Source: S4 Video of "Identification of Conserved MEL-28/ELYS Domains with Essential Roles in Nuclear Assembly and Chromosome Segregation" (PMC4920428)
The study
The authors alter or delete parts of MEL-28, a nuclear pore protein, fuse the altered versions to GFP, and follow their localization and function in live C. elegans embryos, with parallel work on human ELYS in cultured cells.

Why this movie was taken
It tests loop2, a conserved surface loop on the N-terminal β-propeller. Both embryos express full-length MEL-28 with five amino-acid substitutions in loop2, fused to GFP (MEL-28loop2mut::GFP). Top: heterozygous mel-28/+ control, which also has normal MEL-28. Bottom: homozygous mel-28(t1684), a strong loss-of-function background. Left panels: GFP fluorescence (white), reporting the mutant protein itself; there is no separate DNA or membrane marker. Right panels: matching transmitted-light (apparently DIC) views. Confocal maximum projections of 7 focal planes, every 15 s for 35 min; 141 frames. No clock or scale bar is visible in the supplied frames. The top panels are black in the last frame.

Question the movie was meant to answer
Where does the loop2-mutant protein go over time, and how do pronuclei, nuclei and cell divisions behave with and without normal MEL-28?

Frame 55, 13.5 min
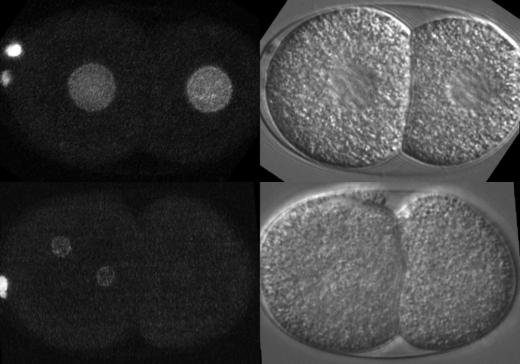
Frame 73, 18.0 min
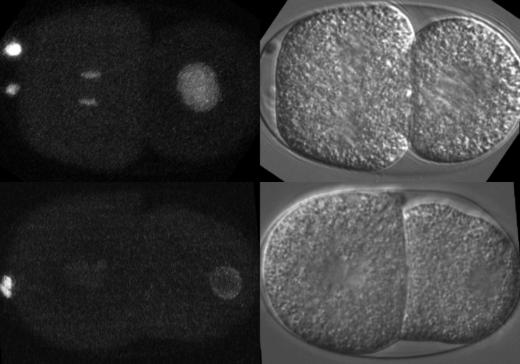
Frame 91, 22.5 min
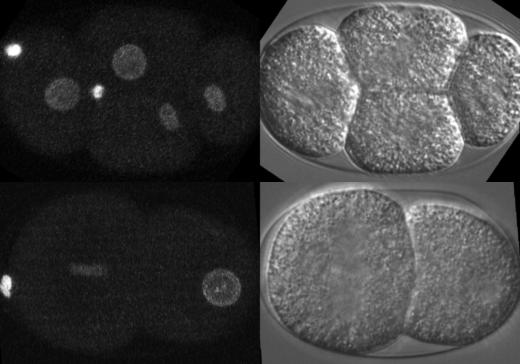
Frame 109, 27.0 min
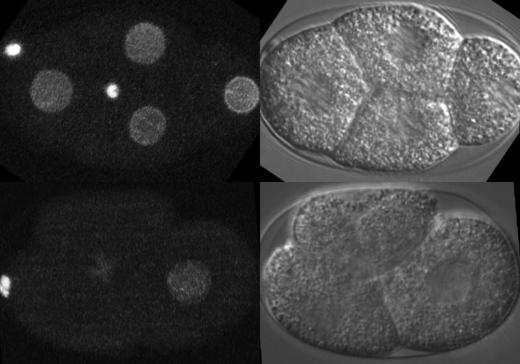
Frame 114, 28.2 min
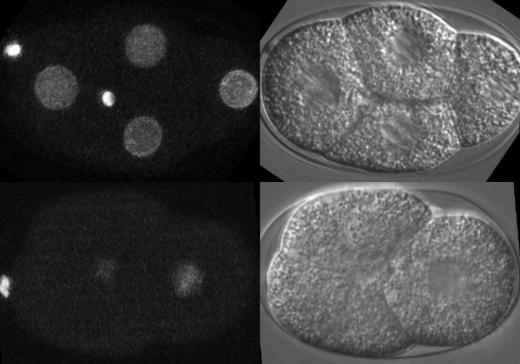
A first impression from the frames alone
The longer-lived nucleus grows and segregates cleanly; the short-lived nuclei do not. Seen: AB's two small ringed nuclei appear at about 12-12.8 min and lose their rims by 15.3-15.8 min, so each stays clearly rimmed for only about 3 min. AB's chromatin later fails to resolve into two sets. P1's nucleus is faint at 14 min, ringed by about 17 min, persists to about 27.5 min, grows close to control diameter, and separates two clean sets at 30.3 min. Both cells carry the same mutant protein. Inference: the loop2 mutant may be slow rather than inactive in building working nuclei. AB, with an almost on-time clock (rim loss within about 0.5 min of the control AB's contraction), may enter mitosis under-replicated or badly compacted, while P1 has time to catch up. Different chromatin origin, ploidy or number of pieces per cell could also explain it.

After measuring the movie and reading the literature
Late cell separates chromosomes; its faster sister fails
In a worm embryo that has only a mutated nuclear-pore protein, the slower rear cell builds a large nucleus and separates its chromosomes cleanly, while the faster front cell has two small nuclei whose chromosomes stay in one mass; why they differ is untested.

What cannot be tested here comes first: no movie lengthens AB's interphase or shortens P1's, and none shows DNA or replication. The difference between the cells is seen; its cause is inferred.

The contrast is real in the single loop2 homozygote filmed. AB's two nuclei have clear rims only from about 12-13 to 15.5 min and reach about 22 px. P1's is faint at 14 min, strongly ringed after 17 min, reaches 44-45 px and separates two clean sets at 30.25-30.75 min. Control nuclei reach about 53 px. AB's chromatin makes one plate, never resolves, and its furrow regresses.

The first reading needs two corrections. AB was not on a normal clock: P0 furrowed about 3 min later than in the control, so AB lost its rims about 8 rather than 11 min after that furrow. AB then took about 8 min from rim loss to furrow, although rim loss is not proof of envelope breakdown. My own impression that P1 was already larger at 15 min did not survive measurement.

Chromosome content is the main confounder. The paper labels AB's chromatin as two oocyte-derived sets and P1's as sperm-derived.

Among three embryos whose only MEL-28 is altered, two show the contrast. In S10, lacking the AT hooks, both nuclei come from one P0 anaphase; AB's is small and ends as two bridged nuclei, while P1 grows to about 43 px and separates cleanly. In the milder S5, AB's nucleus is faint and P1 is late, yet both separate. Two control embryos in the other movies do not show it. Also against a pure time account, S10's P1 is already larger than AB at the same age (28.9 against 15.5 px at 10 min).

The paper reports the ingredients: slow P1 (Fig 3C), nuclei trapped at the AB furrow in 5/7 AT-hook mutants, and a P1 delay partly dependent on ATL-1. It does not state that P1 succeeds where AB fails; S2 and S3 Figs do not either. A stronger replication-stress response in P1 is known, as are bridges after failed licensing.

My commitment: longer interphase helping P1, with abnormal maternal content adding to AB's failure, is the leading account at about 40%. Scoring P1 bridges in mel-28; GFP::MEL-28 1-1629; atl-1(RNAi) embryos would decide it. It is a new case of a known asymmetry.

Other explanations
1. Different chromosome content alone (25%): two unsegregated oocyte-derived sets in AB, one sperm-derived set in P1. For: Fig 3A arrowheads; two AB nuclei and one P1 nucleus. Against: S10, with one nucleus per cell from a shared P0 anaphase, though unequal segregation there is not excluded without a DNA marker and n = 1.

2. Cell identity or faster nuclear building in P1 rather than elapsed time (20%). For: in S10 P1 is larger at equal age; the replication-stress response is strongest in the P lineage (PMC5058509). Against: in this movie P1 is dimmer than AB at equal age.

3. Spindle or kinetochore failure in AB unrelated to nuclear growth (12%). For: long AB mitosis; known MEL-28 kinetochore and spindle roles. Against: P1 separates with the same mutant protein.

4. Focus or depth (3%): AB leaves the imaged planes as P1 enters. For: AB dims at 15.3-16 min while P1 brightens at 16-19 min. Against: stable cytoplasm, furrowing in DIC, later separation, and the S10 repeat.

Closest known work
Nearest: PMC4920428 (source, opened). Same embryos; P1 delay, AB segregation failure and smaller P1 nuclei are reported separately. Left as new: the contrast within one embryo, measured here, and its possible link to time.

PMC5058509 (passages read): under replication stress P1 is delayed more than AB, and the ATR response is strongest in the P lineage. Same timing asymmetry; uses HU/UV; no nuclear growth or better P1 segregation in the passages read.

PMC2660272 (passages read): ATL-1/CHK-1 slows P1, and loss of replication factors delays P1 particularly. No MEL-28.

PMC4521082 (passages read): MCM-7 loss gives failed condensation and anaphase bridges; NPP-8 loss reduces CDC-45 on chromatin; MEL-28 stays on condensed chromatin when CDC-45 is depleted. No AB/P1 comparison in the passages read.

PMC7255879 (abstract only): more CYB-3 in AB than P1. PMC5820297 (abstract only): bridges from incomplete replication are processed at the midbody.

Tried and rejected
Focus/depth swap: rejected. Repeated frames, bleaching: none of consequence.
AB on an on-time clock: rejected (frame sheet).
Rim loss as envelope breakdown: not accepted (in S10 a diffuse nucleus outlasts the bright rim).
P1 already larger than AB before AB rim loss in this movie: my by-eye impression, withdrawn after the disc fit (the first attempt, a check, gave no output).
Parental origin as the only cause: weakened, not excluded, by S10 (n = 1).
Automatic measurement of S10's top embryo failed in many frames; judged by eye.

